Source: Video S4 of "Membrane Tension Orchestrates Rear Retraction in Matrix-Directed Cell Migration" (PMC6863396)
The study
The authors film cancer cells and fibroblasts moving in 3D cell-derived matrix (matrix laid down by fibroblasts, which are then removed) or on 2D stiffness gradients, and ask how the back of a moving cell is pulled forward. They look at the plasma membrane, caveolae (small membrane invaginations) and the actin cytoskeleton.

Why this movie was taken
It shows a live A2780 human ovarian cancer cell before it was fixed and processed for correlative light and electron microscopy, so that fluorescence could be matched to ultrastructure. No drug or knockdown is mentioned. Green is mEmerald-Lifeact, a label for F-actin; the other colour is mCherry-caveolin-1, a major caveolae protein. The caption calls it magenta, but it looks red-orange in the file. Single merged panel, 11 frames. Live imaging was by spinning disc confocal. The frame interval and scale are not given for this movie; the methods give 15 s to 1 min per frame in general.

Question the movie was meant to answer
Where are caveolin-1 and F-actin in the cell, and does either distribution change as the cell is filmed?

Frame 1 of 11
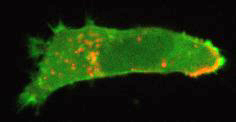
This A2780 ovarian cancer cell is already strongly polarised, with its actin machinery and its caveolae weighted toward opposite ends. The broad end bears ragged, spiky Lifeact-labelled protrusions, so it is probably the front. The opposite end is a smooth, tapered cap and probably the rear, though a single frame cannot show direction of travel. The dim oval between them is most likely the nucleus, lying roughly midway along the cell body.

In migrating cells generally, actin polymerisation pushes the front outward while actomyosin contraction and adhesion release bring the back forward. Caveolae, built from caveolin-1 and cavins, can flatten to buffer membrane tension and are linked to RhoA/ROCK signalling and cortical actin at the rear of other migrating cells (PMC11509677). The experiment asks whether they sit where the rear must retract, and whether they stay there.

Here caveolin-1 forms a nearly continuous band around the rear cap, heaviest along one flank. F-actin lies close against it, with bright knobs just outside the band that may be small blebs or retraction remnants. A second caveolin-1 pool, puncta clustered just ahead of the nucleus, is probably Golgi or endosomal. Light microscopy cannot tell whether the rear band is invaginated caveolae or flat caveolin-1, hence the planned electron microscopy.

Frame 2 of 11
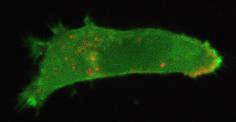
The rear cap has probably begun to draw forward: its tip sits slightly closer to the nucleus and the end of the caveolin-1 band on the flank has shifted the same way, while the leading protrusions hold roughly their positions. That fits the front-rear assignment made earlier, but the step is small and needs later frames to confirm it.

Caveolin-1 stays as a band around the cap, so the membrane domain appears to move with the rear rather than being left behind. The band looks dimmer, but so do the puncta ahead of the nucleus, which points to bleaching or a focus change rather than caveolae disassembling.

F-actin is rearranging faster. The separate knobs along one side of the cap have weakened, while Lifeact remains strong at the tip, just outside the caveolin-1. This could be cortical actin turning over as small blebs or retraction remnants are drawn in; contraction itself is not visible. At the front, one protrusion now holds a more compact actin focus, perhaps at an adhesion.

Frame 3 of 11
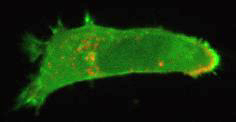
The rear is still being drawn in: the tip has taken a second small step toward the nucleus while the front protrusions hold roughly their ground, which strengthens the case for rear retraction. Caveolin-1 keeps its place as a band lining the cap, so this membrane domain travels with the retracting edge.

F-actin at the tip has merged from a patchy rim into a thicker, more continuous crescent just outside caveolin-1. Cortical actin is probably being assembled or gathered there, as would suit a contracting rear, although myosin is unlabelled and folded membrane could look similar. Lifeact has recovered fully from the earlier dimming, but caveolin-1 in both band and puncta only to about 70% of its first level. A focus change explains the Lifeact dip; some mCherry bleaching remains possible, so total intensity says little.

Ahead of the nucleus, caveolin-1 puncta have rearranged, consistent with mobile endosomal carriers. Actin has brightened in one spike on the cell's side. The compact focus in the longer front protrusion has split into two adjoining spots without leaving its place, so an adhesion there remains possible.

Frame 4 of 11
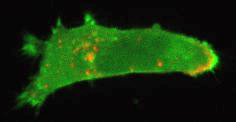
The front is remodelling its actin in place while the rear advances by another very small step. In the protrusion reaching out from the leading edge, diffuse Lifeact has condensed into a compact focus, and the spike on the cell's side has thickened into a double knob. Local actin assembly or folding back of a ruffle could explain both. The leading edge itself gains no clear ground, so extension and rear retraction are not tightly matched over this interval.

A small rounded bulge has appeared on the flank behind the side spikes. With only modest Lifeact and no obvious caveolin-1, it resembles a bleb, where internal pressure pushes out weakly supported membrane, though a small ruffle is possible.

Caveolin-1 still lines the rear cap, with F-actin outside it. The actin crescent looks slightly thinner, too small a change to call disassembly. Ahead of the nucleus, caveolin-1 puncta have regrouped around the brightest spot, as expected if they are mobile endosomal carriers.

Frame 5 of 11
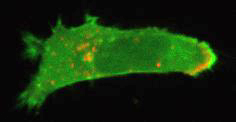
The rear cap is now marked off from the cell body by a sharp indentation on the flank facing the side spikes, while its tip edges forward again. F-actin runs as a thick, continuous crescent from the tip up to this notch, where frame 4 showed separate knobs. Uneven cortical contraction could pinch the membrane here, but so could a small bleb or fold bulging beside it; one frame cannot decide.

Caveolin-1 still lines the inside of the crescent, strongest from the tip along the opposite flank and weak near the notch. The caveolin-1 band moves forward with the end face but keeps this uneven layout while the actin rim changes shape, so the two are close neighbours without being locked together in detail.

The rounded bulge on the flank has sunk to low bumps within one interval, which suits a short-lived bleb, although a ruffle could also collapse this way. At the front, the compact actin focus has spread out again and the double-knobbed spike has forked, with no clear advance.

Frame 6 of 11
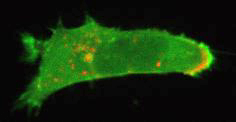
The rear keeps retracting as one smooth cap: its tip takes another small step toward the nucleus, and the notch on the flank has almost closed, leaving only a small actin-rich knob. Closing within one interval favours a transient bleb or fold over a lasting contractile pinch.

Caveolin-1 moves with the cap and keeps its uneven layout, strongest on the opposite flank and still weak near the old notch, so the membrane could smooth out without visible recruitment there. F-actin still forms the outer crescent. It has also brightened at the corner where the caveolin-1-heavy flank meets the cell body; this corner has hardly moved while the tip has retracted, so it may be held by an adhesion.

A faint thread trailing behind the cap is now clear, probably a retraction fibre still attached to the substrate, which would independently support the direction of travel.

At the front, actin has condensed again in the outlying protrusion and the forked spike has become a single point. The protrusions are remodelling without clear advance, so the cell is probably shortening slightly.

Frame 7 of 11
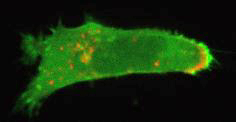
The rear slows but does not stop: its edge makes a step about half the size of the last, and the caveolin-1 band moves forward with it. Only the tip holds back, drawn into a small point with short actin-labelled spikes, while the faint thread behind the cap persists. These look like retraction fibres, drawn out where adhesions let go more slowly than the cell body pulls, although small filopodia would look similar. Local tethering of the tip therefore seems compatible with continued retraction around it.

The old notch stays closed, so that feature was transient, while the flank ahead of it has roughened into several small bumps. Caveolin-1 still lines the cap inside the actin crescent, without spreading into the spikes, so the rear domain holds while the edge changes shape.

At the front, actin in the outlying protrusion has dispersed again, repeating its earlier condense-and-spread changes. That suits a ruffle folding and flattening, or moving through focus, better than a maturing adhesion. The side spike has sunk to a blunt bump. Caveolin-1 puncta ahead of the nucleus are more scattered, with several relocated too far to trace individually, consistent with mobile carriers.

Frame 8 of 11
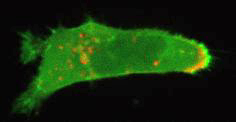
The rear continues to retract slowly, its end face and caveolin-1 band advancing together by another small step. The point at the tip has shortened and its long spike is no longer distinct, although a slight peak remains. This suits a local tether letting go, or slack membrane being drawn in, while the rest of the edge keeps moving. The trailing thread is fainter, as expected if a retraction fibre is detaching or thinning, though a thread this thin could also have left the focal plane.

Caveolin-1 keeps its band inside the actin crescent, heaviest on the same flank, so the change at the tip does not disturb the layering.

At the front, the outlying protrusion has regained distinct actin spikes and the other leading protrusion has spread slightly outward, but the leading edge of the body does not follow. The side bump has sharpened again, another reversible change. Caveolin-1 puncta ahead of the nucleus have rearranged again, whereas the bright one toward the rear has hardly moved, so carrier mobility probably varies within the cell.

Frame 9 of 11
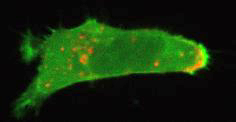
The rear retracts faster again, and the whole end face of the cap moves with it, leaving the edge blunter and smoother as the remaining peak at the tip is absorbed. F-actin still forms a thick crescent along this edge. Its outline is now smooth, although Lifeact brightness along it is not more even, so a uniformly pulling cortex is only a guess and myosin activity remains unseen. The actin-rich corner on the caveolin-1-heavy flank barely moves and now juts out, so the membrane there may still be held by an adhesion.

Caveolin-1 moves forward with the edge as a band inside the crescent, still strongest toward that flank. A caveolin-1 punctum is now clear just inside the cap, where only a faint spot lay before. It could be a carrier travelling to or from the rear membrane, or one entering focus; no budding is visible.

At the front, the outlying protrusion has condensed its actin once more, continuing the reversible cycle. Caveolin-1 puncta have appeared near the side bump and the base of the other protrusion, but no band forms at the leading edge.

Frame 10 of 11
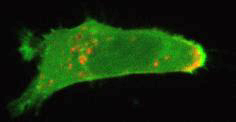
The rear takes another, slightly larger step toward the nucleus, with the rounded end face moving as a unit, so the recent quickening of retraction is sustained. F-actin keeps its smooth outer crescent. Caveolin-1 moves with it as the inner layer and now reaches more evenly across the end face, though still heaviest toward the same flank. The actin-rich point on that flank persists as a sharp corner with a thin spike just behind it, so some local attachment probably remains while the rest of the rim advances.

The caveolin-1 punctum seen just inside the cap is gone from there, and a similar one lies much closer to the nucleus, near the bright spot that has hardly moved. If it is the same carrier, it travelled forward about six times as far as the edge did in this interval, as vesicle transport would; where it formed is unknown.

At the front, the longer protrusion reaches slightly farther and the outlying one spreads again, without the leading edge of the body clearly following.

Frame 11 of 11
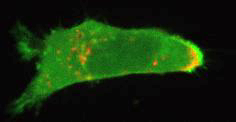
The rear takes another large step toward the nucleus, and its cap becomes more tapered as the flank opposite the heavy caveolin-1 draws in. F-actin now runs as a thick rim farther along that flank, so the contracting cortex may be widening, although myosin is unlabelled. The sharp corner on the other flank has shortened to a bright actin knob, while the thin spike behind it stays put as the edge moves away. That favours an anchored retraction fibre over a filopodium.

Caveolin-1 keeps pace as the inner layer and is now brighter across the end face than along the flank that was heaviest at the start. Across the movie it remains concentrated at the rear while its band shortens and the actin outside it goes from patchy knobs to a smooth crescent. This places caveolin-1 where it could sense or shape rear contraction, but cannot show that it drives it.

At the front, the outlying protrusion spreads wispy actin outward while the longer one becomes streaky without advancing. Caveolin-1 puncta ahead of the nucleus scatter again and still form no band there; a faint one near the rear of the nucleus lies close to where the fast-moving punctum was last seen.

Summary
This A2780 cell is polarised, with caveolin-1 and thick cortical F-actin at its tapered rear and spiky, actin-rich protrusions at its front. Frame times and scale are not given, so timing here is by frame number and distance is relative to cell length.

The rear drew forward in every interval without a true pause, by about 0.4–1.5% of the starting cell length per frame: fast at first, slowest around frames 7–8 and faster again in frames 9–11. In frames 7–8 only the tip lagged, drawn into a small tethered-looking point. Rear actin went from separate knobs (frame 1) to a thick crescent (from frame 3), whose outline became smooth from frame 9. Brief bulges and a notch (frames 4–6) probably reflect blebs or folds. Fine trailing threads, and a spike that stayed put as the edge left it (frames 9–11), are probably retraction fibres.

Overall the rear moved about a tenth of the cell's length and the nucleus about half that. The front protrusions crept outward but the leading edge of the body barely moved, so the cell shortened modestly. Actomyosin contraction is the likely pulling force, but myosin, tension and adhesions were not labelled.

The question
The movie answers it clearly for location and partly for change. Caveolin-1 lines the rear cap in every frame and also occurs in puncta, mostly ahead of the nucleus; no band forms at the leading edge. F-actin is at the rear rim, along the cell edges and in the front protrusions.

The rear enrichment persists, but its detail changes. Actin goes from knobs to a crescent (frames 1, 3 and 9), while caveolin-1 goes from a long flank-weighted band to a shorter one that is brightest across and near the end face (frames 1, 10 and 11). Caveolae also stay stably associated with the rear in migrating RPE1 cells (PMC11509677). One cell in one plane cannot show whether caveolae cause retraction, nor whether this caveolin-1 is in invaginated caveolae.

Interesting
First, F-actin lies outside caveolin-1 at the tip, although caveolin-1 is a membrane protein and cortical actin normally underlies membrane. Actin-rich microprotrusions or folds may extend beyond a caveolae-rich zone. However, the offset is clear only across the end face and nearly vanishes along the flanks. A small channel shift along the cell axis would do the same, so the layering is uncertain. Bead registration, a membrane dye and the matched electron microscopy would test this.

Second, the caveolin-1 band shortens: its forward end on the flank, next to an actin-rich corner that seems held, moves about a third as far as the tip. From frame 3 to 11 the band also becomes about a quarter brighter, while the puncta ahead of the nucleus do not brighten overall. The domain may be gathered together as rear membrane loses area, rather than simply carried along; the same study describes membrane accumulating at retracting rears. I am moderately confident of the shortening, less of the mechanism. Photoconverting caveolin-1 on the flank, with cavin-1 and tension imaging, could separate gathering from exchange.

Third, a caveolin-1 punctum brightens inside the cap in frame 9, and a similar one lies nearer the nucleus in frame 10. This could be endocytic recycling of rear membrane, but the same study saw no significant internalisation of labelled rear membrane, which weighs against it as a major route. Confidence is low, since identity and focus are uncertain; fast volumetric tracking with endosomal markers would test it.

